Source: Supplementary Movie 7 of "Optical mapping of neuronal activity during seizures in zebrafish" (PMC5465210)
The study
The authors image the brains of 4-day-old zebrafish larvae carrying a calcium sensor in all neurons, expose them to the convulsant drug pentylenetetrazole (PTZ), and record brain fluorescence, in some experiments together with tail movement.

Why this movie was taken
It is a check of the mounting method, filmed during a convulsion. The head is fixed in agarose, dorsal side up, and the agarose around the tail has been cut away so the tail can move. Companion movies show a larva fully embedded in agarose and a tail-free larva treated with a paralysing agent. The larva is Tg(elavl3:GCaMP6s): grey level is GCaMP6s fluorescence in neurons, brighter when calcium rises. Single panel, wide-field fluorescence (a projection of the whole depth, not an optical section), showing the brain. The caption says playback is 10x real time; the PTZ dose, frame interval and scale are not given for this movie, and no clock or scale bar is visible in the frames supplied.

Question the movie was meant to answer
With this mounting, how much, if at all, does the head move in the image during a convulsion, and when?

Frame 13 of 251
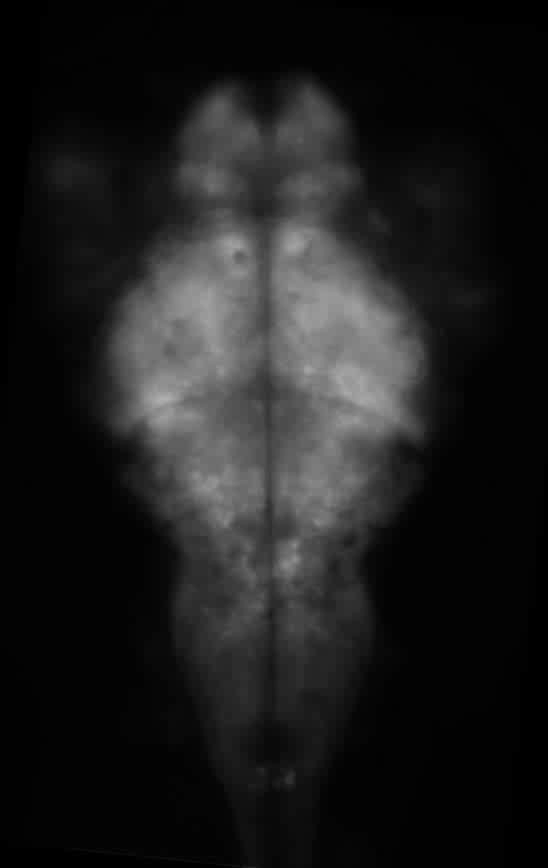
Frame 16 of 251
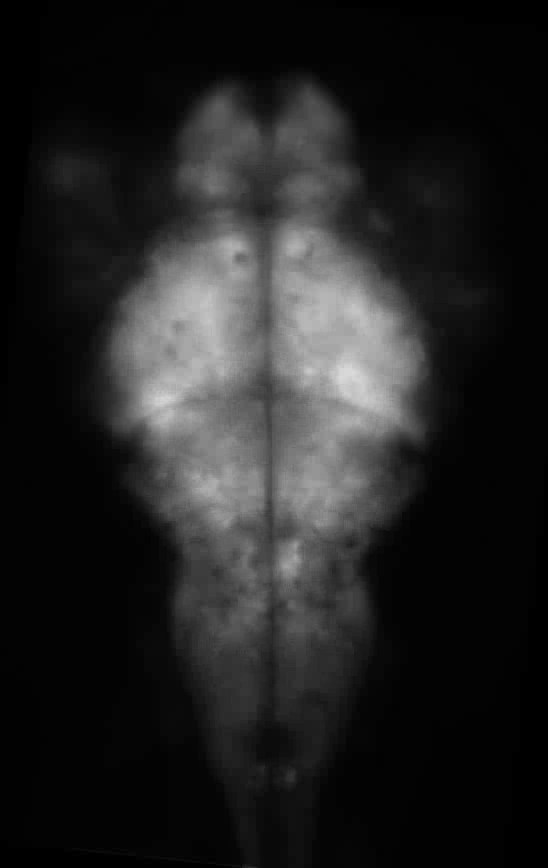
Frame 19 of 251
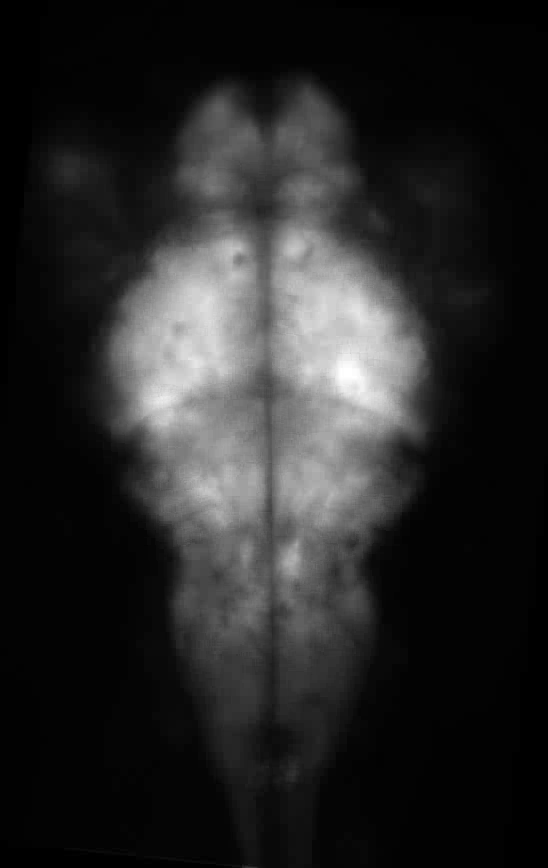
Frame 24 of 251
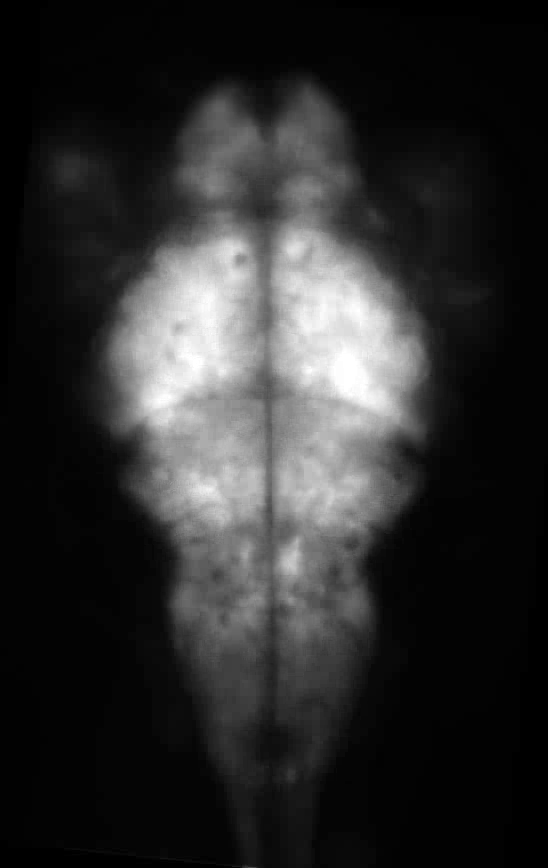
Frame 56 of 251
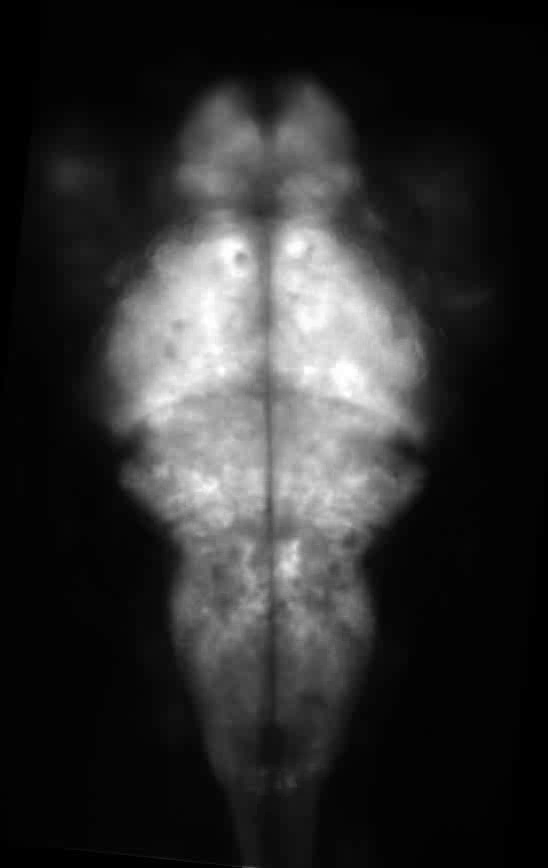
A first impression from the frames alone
Tissue texture differs at matched calcium level between rise and recovery, pointing to a depth shift or a change in which layers glow. Seen: at frame 13 (about twice rest) the oblique border bands are soft, replaced by a broad glow and a dark arc, and the rostral hindbrain shows blurred dark holes. At frame 88, at a similar overall level (about 1.8-2.2 times rest), the bands are thin and crisp and fine diagonal streaks and cell clusters are resolved. The second event repeats this: frame 133 is soft, while frames 193-201 are sharp. Brightness alone therefore does not explain the softening. Inference: the head tilts or moves in depth while muscles contract, which is the motion the in-plane measurements could not show. A biological alternative is that deep neurons dominate the rise and superficial cells hold calcium longer in the decay.

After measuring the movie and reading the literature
Brain regions fade unevenly after a seizure
At the same overall brightness, the hindbrain of three seizing fish larvae looks smoother while the seizure builds than while it fades; because this also happens in the paralysed larva, it mostly reflects central hindbrain tissue holding its calcium signal longer than the sides, not the head moving out of focus.

As a seizure spreads through a zebrafish larva's brain, does the picture go soft because the head leaves focus, or because different tissue is glowing? The first reader saw softer texture while calcium rose than while it fell, and favoured motion. What no test here can reach is depth: a wide-field projection cannot show which layer glows.

The softness is real. At matched brightness, relative texture in the cerebellum and rostral hindbrain is 23% and 14% higher in the fall than in the rise in the two events (2-6 px), though only 4% and 1% at 6-12 px. Part of the quoted contrast comes from the file: frame 13 is a compression key frame and frame 88 is not. Key frame against key frame, the loop remains, smaller.

The deciding control is the paralysed larva. Its medulla moves 0.44 px or less, yet its loop is larger, 43% at 2-6 px and 22% at 6-12 px. The embedded larva shows it too, so it appears in 3 of 3 larvae and 4 of 4 events. In the main movie softness does not follow displacement, but the caudal hindbrain does shift up to 7.8 px, so tilt may add to it there.

What changes is which tissue is bright. Counted from a common peak, medial hindbrain fades more slowly than lateral in 3 of 3 larvae and 4 of 4 events, in every overlapping box tried. Counted only after movement ends, this holds fully in the paralysed and embedded larvae, but in 21 of 24 boxes per event in the main movie, and 15 of 24 for event 1 with a late baseline. I infer that broad lateral light fades first and uncovers slower, finely structured medial tissue; I did not reconstruct the texture loop from these decays. A ladder of bars in the paralysed larva fits, but is weak once the bars are chosen independently. Sensor saturation could explain slow decay in two larvae, but runs the opposite way in the main one.

The source paper already plots loops between regions at 15 mM PTZ (Fig 5c,f), so unequal timing is a known kind of result. Its figures treat the medulla as one region or as left and right halves. The group's later light-sheet study found no regional difference in decay, with the hindbrain as one region. What is left as new is the medial-lateral difference within the hindbrain and its effect on image texture, in three larvae, one per mounting. Sectioned recordings of paralysed larvae, analysed by cell position, would settle cause and depth.

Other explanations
1. Head tilt or depth shift. FOR: the caudal hindbrain in the main movie shifts up to 7.8 px in both events, returning by about frames 70-85 and 181; the medial-lateral result is weaker once movement has ended; 200 ms exposures, if used here, could smear vibration. AGAINST: the loop is in the paralysed larva; softness does not follow displacement (brightness-corrected deficit -25% at f9 with 0.3 px, -6% at f145 with 7.2 px, -2% at f161 with 6.0 px); uniform blur of the fall frame barely improves the fit (R2 0.9780 to 0.9789 main, 0.8852 to 0.8860 paralysed); resting 4-8 px structure keeps its absolute contrast at f10-13. About 15% as the shared main cause, about 50% as a contributor in the main movie.
2. Compression. FOR: 1-2 px detail, including resting structure, collapses during fast brightening (slope down to 0.2-0.5), and the main loop almost vanishes at 6-12 px. AGAINST: key-frame pairs keep it; the other two larvae keep it at 6-12 px; box-average decays do not depend on fine detail. Contributor; about 5-10% as sole cause.
3. Indicator saturation prolonging bright tissue. FOR: slower decay goes with larger dF/F in the paralysed (Spearman 0.79) and embedded (0.48) larvae. AGAINST: reversed in the main larva (-0.68); the paper states no saturation at the highest levels (Fig 2 caption), which concerns the recording. Not excluded in 2 of 3 larvae.
4. Brightness alone: excluded by matched-brightness comparison.

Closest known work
Nearest: the source paper PMC5465210 (opened). Same: region-against-region loops at 15 mM PTZ (Fig 5c,f). Left as new: a difference inside the hindbrain, its link to image texture, and its presence in the paralysed larva.
PMC9139036 (passages opened): same group, two-photon light-sheet. Same: slow ictal decay (median 15.1 s). Differs, and speaks against a broad claim: no significant difference in duration, rise or decay time between ten regions; hindbrain is one region. It cites a caudo-rostral ictal wave paper (its ref 43) that I did not find.
PMC6424556 (passages opened): confocal PTZ imaging; region traces and tectal neurons; no medial/lateral decay in the passages read.
PMC6124808 (passages opened): light-sheet PTZ, hindbrain divided along the body axis; spectral modelling, not event decay.
PMC13550772, PMC7035958: openings or titles only in search results.

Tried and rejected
Head motion as the shared main cause: present in the paralysed larva. Pure defocus: blur hardly improves the fit. Compression alone: key-frame pairs keep the loop, though it inflates frame 13 vs 88. 'Lateral rises first': not in the main larva. Saturation as a uniform account: reversed in the main larva. Ladder as strong evidence: weakened by held-out and pre-event masks. My first half-decay times used each region's own peak, which inflated main event 1; replaced by a common clock. One script failed and was rerun.

